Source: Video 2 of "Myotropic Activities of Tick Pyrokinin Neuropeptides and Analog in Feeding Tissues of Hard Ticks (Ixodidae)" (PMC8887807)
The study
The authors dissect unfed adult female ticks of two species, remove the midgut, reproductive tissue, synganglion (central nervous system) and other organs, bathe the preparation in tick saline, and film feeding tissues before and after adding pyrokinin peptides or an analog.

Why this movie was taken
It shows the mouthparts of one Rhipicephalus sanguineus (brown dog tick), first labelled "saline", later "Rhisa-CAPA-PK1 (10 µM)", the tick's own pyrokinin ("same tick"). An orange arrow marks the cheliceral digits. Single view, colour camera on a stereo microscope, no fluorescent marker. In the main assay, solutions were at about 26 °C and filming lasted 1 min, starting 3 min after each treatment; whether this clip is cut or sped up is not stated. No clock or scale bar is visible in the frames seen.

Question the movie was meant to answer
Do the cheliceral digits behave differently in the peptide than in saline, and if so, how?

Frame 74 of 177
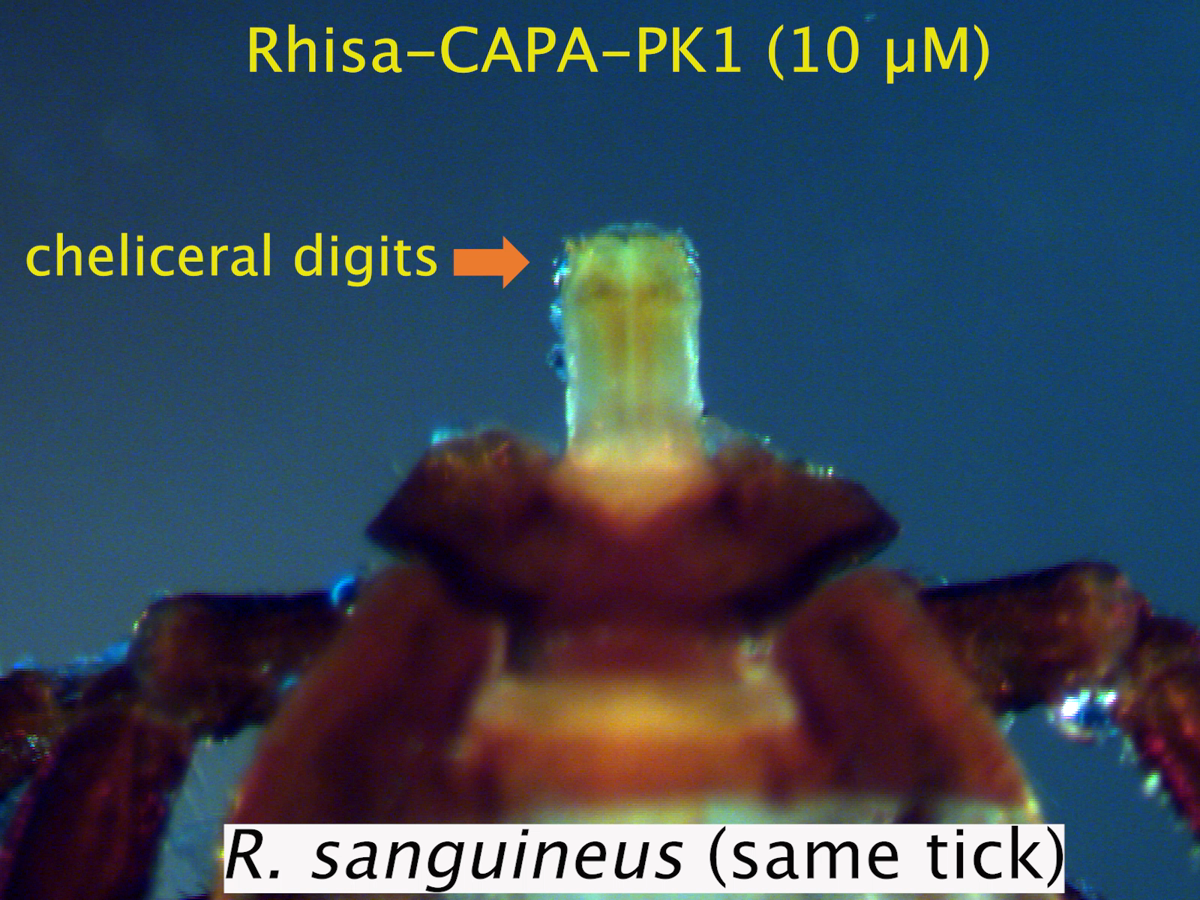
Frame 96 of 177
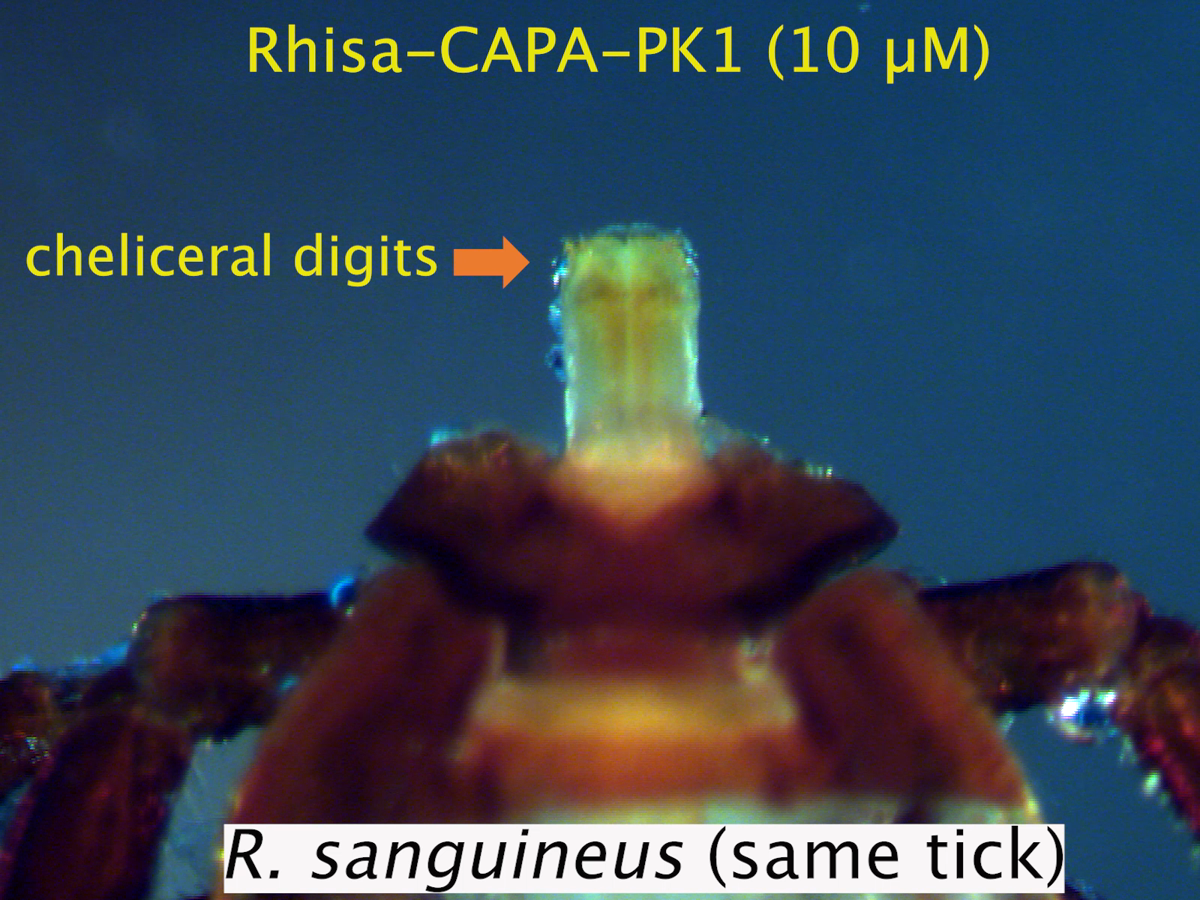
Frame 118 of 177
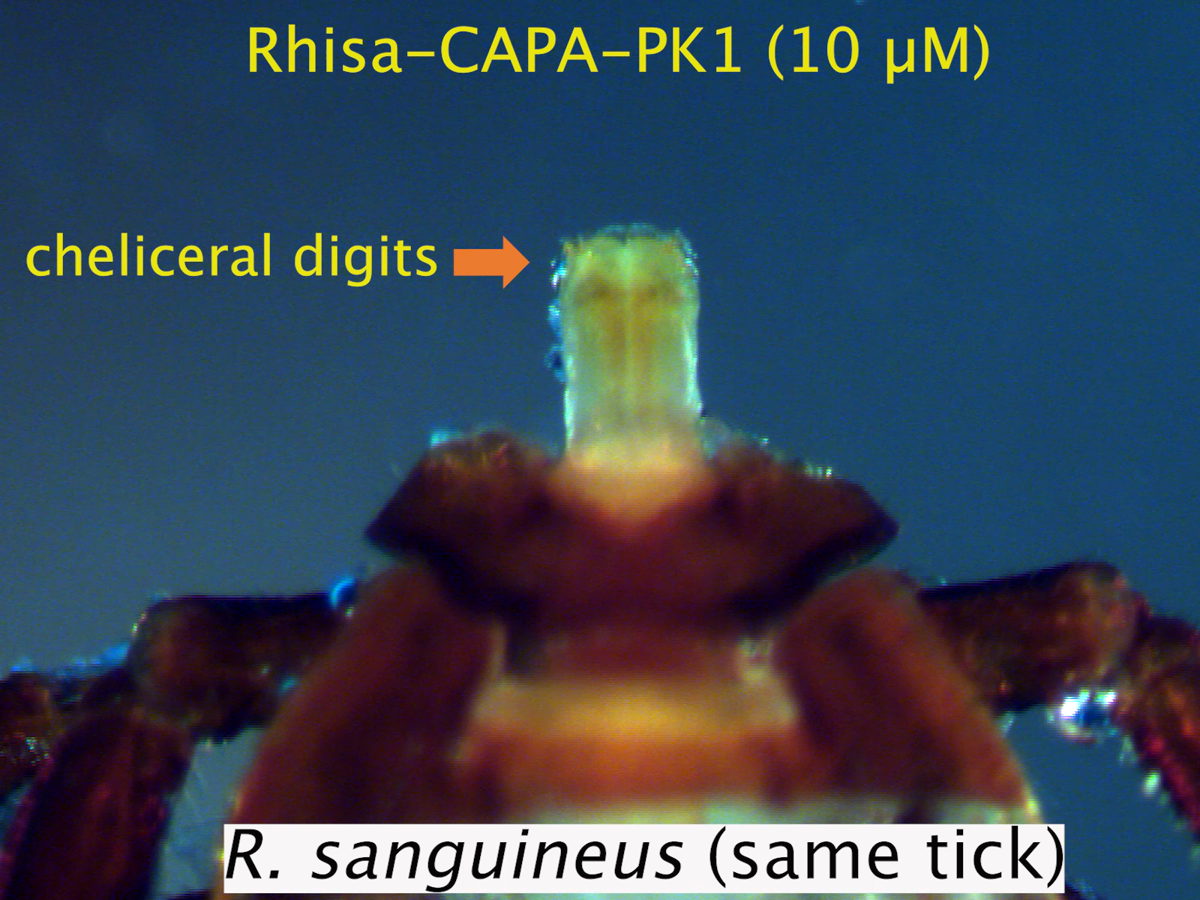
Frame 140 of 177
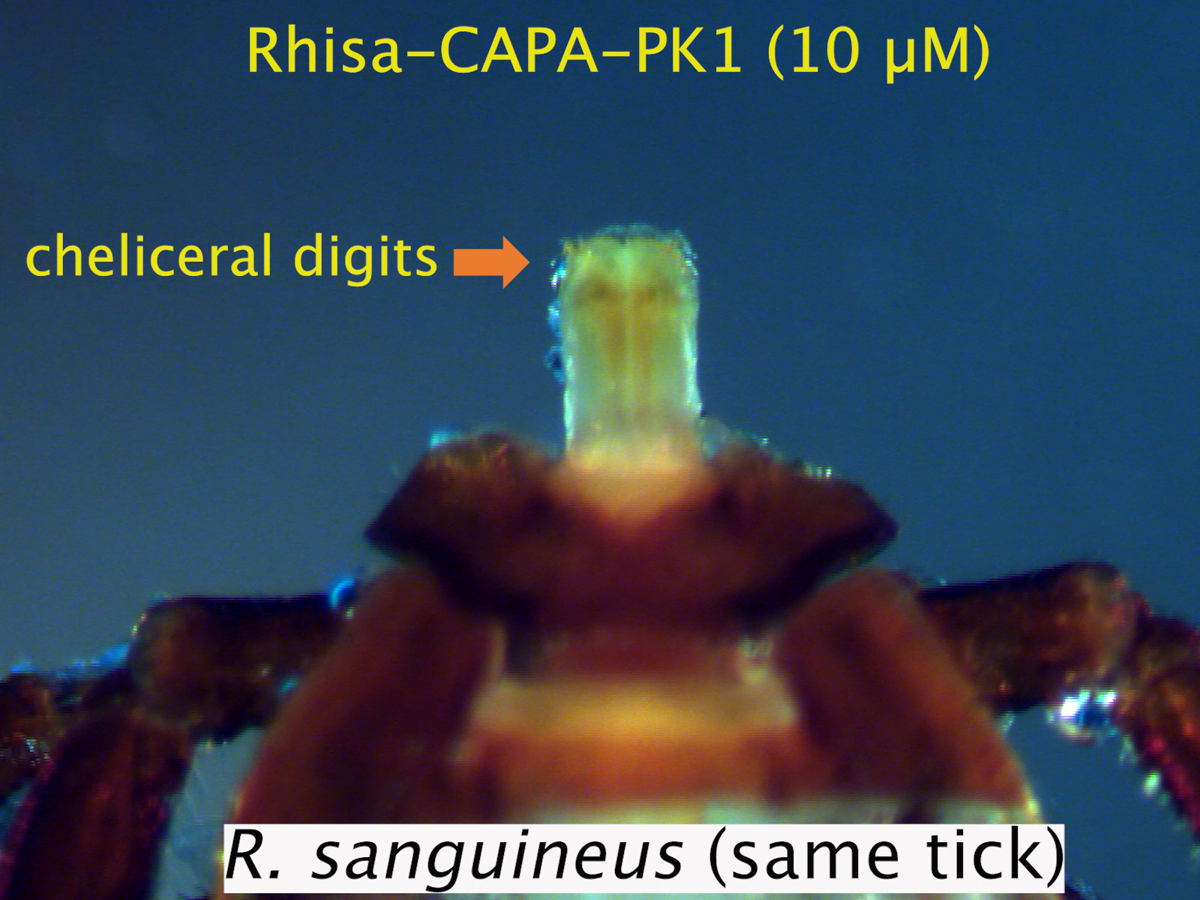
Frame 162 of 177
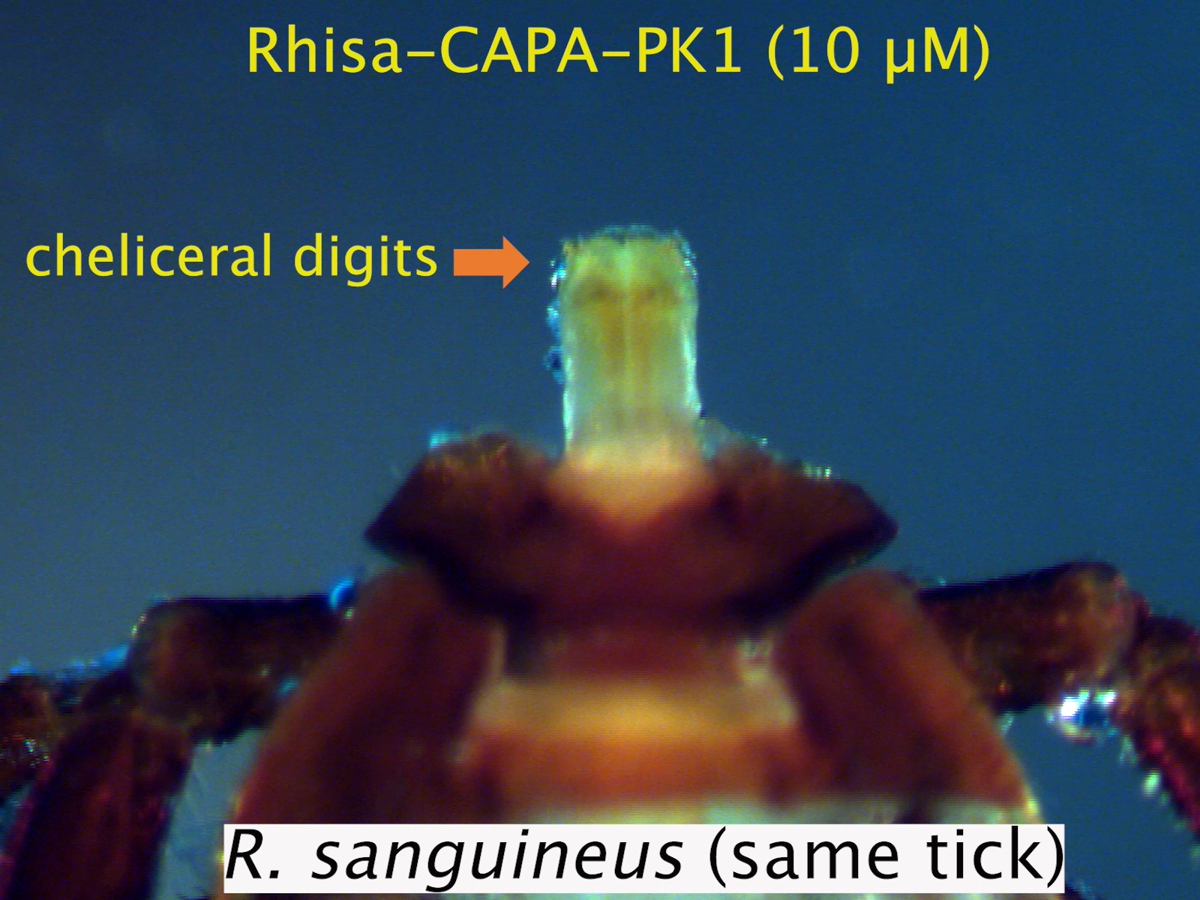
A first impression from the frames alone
The two digits twitch weakly and largely independently in peptide, with no central nervous system. Seen (frame-by-frame notes): both digits rest in saline. In Rhisa-CAPA-PK1 the arrow-side digit makes roughly fifteen brief outward swings at irregular intervals and its partner makes fewer. Most swings are on different frames; frames 145 and 148 are shared. The shaft, basis and legs do not share them. Known: the synganglion was removed, and each chelicera has its own digit muscles. Inference: each muscle, or its severed motor endings, is excited locally. Random transmitter release or single-unit contraction would give small, irregular, uncorrelated twitches, whereas a surviving pattern generator should give paired, regular strokes. Caution: each swing is only about 1% of the shaft's width and cannot be seen in the contact sheets alone.

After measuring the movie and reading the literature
Tick's two mouth-blades move without clear shared timing
In one brown dog tick, adding a tick peptide set both tiny cutting blades of the mouthparts moving by about a pixel or less, with no clear shared timing; in one tick of a second species, given a related analog, only one blade beat strongly, and it beat regularly.

First, what cannot be shown. No clip shows the digits after scrambled peptide, a mock saline change, washout or a transmitter blocker, and pharynx and digits were not measured together. The cause of the motion is therefore untested, and each species rests on one tick.

What is seen: a tick cuts skin with two cheliceral digits, one per chelicera. The first reader saw both rest in saline and twitch weakly and separately in pyrokinin. The motion is real. After removing about 3 px of drift, fast motion remains only at the two digit tips, and the saline map is flat. Sideways SD rises about fourfold on the left and nearly sixfold on the right; the shaft edge hardly changes, though a bubble control on the left rises nearly threefold from a smaller base. It is not fifteen outward flicks: 25 of 72 left frames and 45 of 72 right frames pass three saline SDs, in both directions. Sampling is too sparse to count strokes.

In this one tick, the digits share no clear timing: displacement correlation 0.01, other lags within 0.18. Against independence, another version of the measure gives -0.22 at zero lag and 0.26 at one of nine lags, and large excursions overlap in 6 frames against 3.1 expected, at the edge of chance. Coupling of 0.3 would be missed about a quarter of the time. "No clear shared timing" is fair; "independent" is not proven.

In the single Ixodes clip, in analog, one digit beats regularly about every 5.2 frames and is still in saline. The other side is far weaker. An inner left window does not follow it (0.05), but an outer one does (0.84), perhaps by registration bias. The Ixodes clip therefore shows one-sidedness, not independence. Its regular beat does not suit random transmitter release; the Rhipicephalus digits show no secure rhythm.

The paper already reports drug-induced digit movement in both species and argues against neuronal stimulation. Its opened Figures 2 and 5 count pharynx-esophagus contractions; the supplement lists video titles. Figures 1, 3 and 4 were not opened; their captions concern other measurements. Left as new are side differences and timing, for which I found no other report.

Best reading, inferred and about even odds: the drug excites each side's muscle apparatus separately. Passive pull by the pharynx, which moves at a similar rate in other animals, handling, and surviving nervous tissue all remain open. High-speed film of digits and pharynx with scrambled peptide and a release block would decide.

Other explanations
1. Tracking noise, compression or colour-sampling error during drift: against, shaft controls stay near flat and Video_4 barely drifts yet moves more; for, the bubble control rises nearly threefold; 3% as the whole cause. 2. Passive pull from pharynx or esophagus pumping: in other animals these peak at 0.13-0.22 per frame, near the digit rate; not tested in the same animal; one-sided motion speaks against; 17%. 3. Handling or solution change: no control clip of the digits; the paper's scrambled peptide was scored on pharynx-esophagus only; 15%. 4. Surviving central drive: synganglion removal is stated in Methods, not checked in this clip; weak overlap of large excursions is for it, lack of correlation against; short fixed delays could hide in the coarse sampling; 15%. 5. Random unit twitches by side, a form of the local reading: fits the irregular right digit here, fails the Ixodes beat.

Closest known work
PMC8887807 (source, opened) is nearest: same movement, same drugs, same no-CNS argument. Left as new: only the left-right timing and one-sided rhythm, each from one tick. PMC9272880 (opened at keyword passages): receptor silencing and feeding; cites the source; no digit timing in passages read. PMC6957509 (opened at keyword passages): Ixodes ricinus mouthpart anatomy, paired chelicerae with muscular base; no peptide, no digit timing in passages read. PMC11091117 (search abstract only): kinin and tick midgut peristalsis. PMC7255104 (search abstract only): pyrokinin on mosquito hindgut. Searches found no report of independent or one-sided digit rhythm; they cover open titles and abstracts only, so older tick muscle papers could hold it.

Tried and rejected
Tracker with a sign error diverged, corrected. Scripts stopped on formatting errors, rerun. Sparse-twitch reading rejected. Shared ~0.19 per frame rhythm in both species rejected: left Rhipicephalus p 0.014, uncorrected over four regions, while a control reached 0.044 and the right digit 0.35; the 0.195 peak is absent in the first half, and below null in the second (0.29 against 0.38); the first half instead peaks at 0.475, just over null, 0.39 against 0.36. A period with 10% jitter or less would usually have been found, assuming signal three times noise. Ixodes midline rod rate (0.141) is not secure: tracked power 0.14 is below the 0.19 null computed for the digits. Real time rate unknown, as frame rate is not given.

